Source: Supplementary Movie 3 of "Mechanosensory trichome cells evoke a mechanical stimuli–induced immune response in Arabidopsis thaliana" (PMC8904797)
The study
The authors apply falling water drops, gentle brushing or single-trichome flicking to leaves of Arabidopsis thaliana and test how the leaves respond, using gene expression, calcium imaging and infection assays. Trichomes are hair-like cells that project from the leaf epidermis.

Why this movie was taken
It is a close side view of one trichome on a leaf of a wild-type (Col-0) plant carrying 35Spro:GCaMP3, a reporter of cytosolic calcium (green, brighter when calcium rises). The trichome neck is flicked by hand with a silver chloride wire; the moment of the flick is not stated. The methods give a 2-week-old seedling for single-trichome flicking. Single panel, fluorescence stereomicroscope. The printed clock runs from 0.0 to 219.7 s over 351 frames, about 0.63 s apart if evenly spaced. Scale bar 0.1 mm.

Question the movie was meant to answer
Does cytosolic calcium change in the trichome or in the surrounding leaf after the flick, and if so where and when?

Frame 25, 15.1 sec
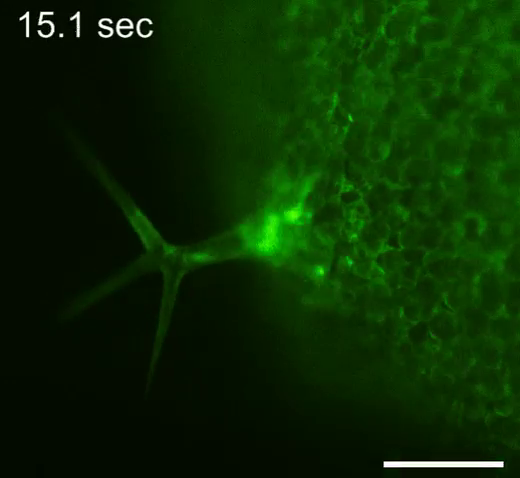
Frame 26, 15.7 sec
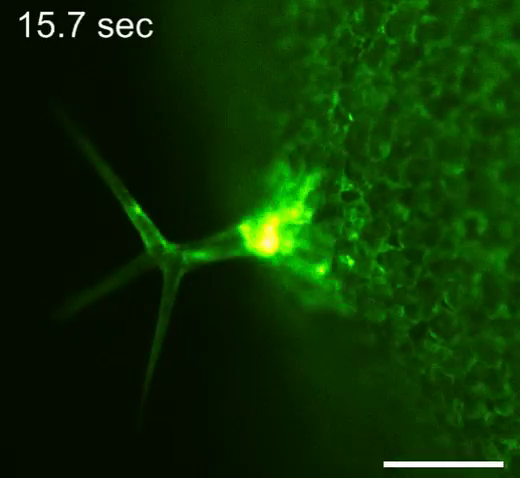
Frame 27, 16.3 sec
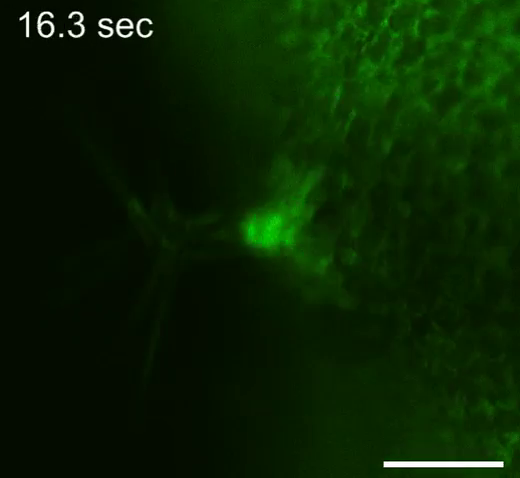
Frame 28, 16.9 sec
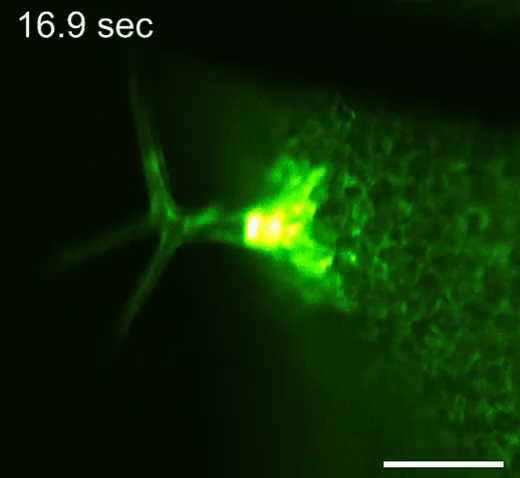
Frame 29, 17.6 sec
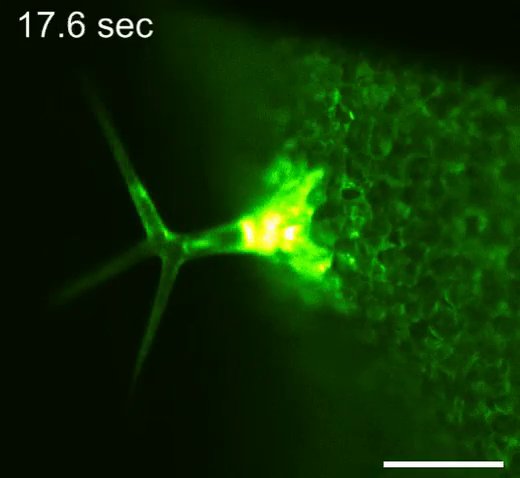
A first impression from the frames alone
The first calcium rise appears lopsided, and its side may follow the bending direction. Frames: at 15.1 s the trichome is displaced sideways. The first strong GCaMP3 arm lies in skirt cells on the side it moved away from, while the opposite side shows little beyond one spot. At 16.9 s the trichome has swung past rest the other way, and the opposite flank has become strong. Inference: the stretched side of the base may open calcium channels first, with each stroke adding the flank it puts under tension. Established knowledge: stretch-gated channels respond to membrane or wall tension. Confounds: 0.63 s sampling, the wire's shadow at 16.3 s, and the second flank having already begun to rise at 15.7 s. The notes describe the fan and the return stroke but do not link side to bending direction.

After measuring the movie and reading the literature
One-sided first calcium rise is mostly optical
In the one flicked leaf hair that could be measured, the cells at its foot seem to light up on one side first, but that side stays brighter throughout and the wire's shadow was crossing the other, and once both are allowed for, no side is shown to lead by more than about 0.3 seconds.

The test this idea needs, driven bending one way and then the other at high speed, cannot be run here; there is one event in one side-viewed trichome.

A trichome is a stiff lever on a collar of skirt cells, so channels might open first on the stretched side. The first reader saw the upper skirt light up at 15.1 s while the hair lay downwards, and the lower skirt strengthen at 16.9 s after it swung up.

The movement is real. The branch point is about 10 px below rest at frame 25 and 28 px above at frame 28, and the wire's shadow crosses down and back.

The lopsidedness is real as brightness, not shown as order. At frame 25 the upper flank's rise is 2.23 times the lower's, but at plateau it is still 1.62 times. With the wire's shadow corrected from neighbouring quiet leaf, the ratios are 1.51 and 1.48. The imbalance is therefore a lasting amplitude difference, plus a shadow leaving one side and covering the other. Why the lower flank is weaker, optics or biology, is untested.

As fractions of their own plateau the flanks stand at 0.26 and 0.29 at frame 25 (difference -0.03, CI -0.09 to 0.03). A 0.2 s lag injected into the lower flank would have been detected. All 24 upper and 22 lower blocks had begun to rise.

Some results go the other way. Without shade correction the upper flank leads slightly (0.25 v 0.19). If the base moved 4 px more than the leaf, a borderline lead appears at frame 26 (0.08, CI 0.00 to 0.16), and an implausible 8 px makes it clear. On the return stroke the preferred analysis gives the lower flank no extra gain (0.29 v 0.37), but uncorrected, shifted versions do (0.35 v 0.22). Frame 27, in deep shadow, also favours the lower flank. I therefore bound any lead at about 0.3 s rather than deny it.

In Movie 2 one trichome shows a bias of about 5 s between sectors, so longer biases can be detected. Its bending is hidden by blur, and the sector a simple lean would stretch is not first. Movie 1 is too coarse.

The source reports the base rise without sides; Fig. 4g starts at 1 s with both flanks lit, and Supplementary Fig. 10 is anatomy. The nearest opened work with the same idea is the flytrap hair model.

Conclusion: near-simultaneous response of both visible flanks is the better reading for this one flick; stretched-side-first is not supported.

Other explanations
1. Stretched side first, each stroke adding its flank. For: raw upper arm is on the side the hair moved from; uncorrected or shifted analyses give a small upper lead, and some give the lower flank more gain on return; flytrap model has stretch and contraction on opposite sides. Against: gone with best registration and shade correction; both flanks near 0.6 before the return stroke; 1 event. About 10%.
2. A real upper lead below about 0.3 s, cause unknown. For: compatible with the 4 px case. Against: not required by the preferred analysis. About 20% (includes 1).
3. Cell-to-cell heterogeneity, some skirt cells first regardless of direction. For: blocks above 0.4 of plateau at frame 25 lie on both flanks (2 of 24 upper, 3 of 22 lower); hand-picked spots 0.59 upper collar, 0.55 lower collar, 0.54 lower far, but also 0.34 upper far and 0.10 upper rim. The spots were chosen after seeing the images. About 50% as a contributor.
4. Focus or movement alone. Against: the rise is several-fold and persists at rest. Minor.

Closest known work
Nearest opened, same tissue: PMC8904797 (source), trichome-base rise, no side analysis. Nearest opened, same idea: PMC7795956 (passages), a model of the Venus flytrap hair with maximum stretch 1.036 on one side and 0.965 on the opposite; no calcium, different organ. PMC8857258 (passages): podium cells of the flytrap indentation zone give the first GCaMP6f signal on sub-threshold bending; no order of sides in the passages read. PMC7963481 (abstract only): stretch-activated channel homologues in trigger hairs. Zhou et al. 2017 PCE: not opened, known only through the source and its peer review, skirt-cell oscillations after touching one trichome; whether sides were mapped is unchecked. Left as new: nothing established; only a bound of about 0.3 s on a side lag in one trichome.

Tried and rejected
Raw dF/F by flank as timing: rejected, mixes amplitude and shadow. Frame 27: rejected as a timing point, light falls to about 0.5x, though its corrected value favours the lower flank. 8 px shift: rejected as larger than the branch-point movement; results reported. Later plateau (frames 37-40) as denominator: corrected 0.26 v 0.26 at frame 25. My earlier wording that shadow was the main cause, and that the lag is under 0.2-0.25 s, was too strong: the amplitude difference is larger than the shadow part and 0.3 s is the safer bound. My earlier statement that the upper flank gains at least as much on the return stroke holds only for some settings. Movie 2 left trichome unusable. Movie 1 brushed over at frames 30-33 and too small. Movies 4 and 5 not opened: whole-leaf brushing, gl1 lacks trichomes. A check failed.

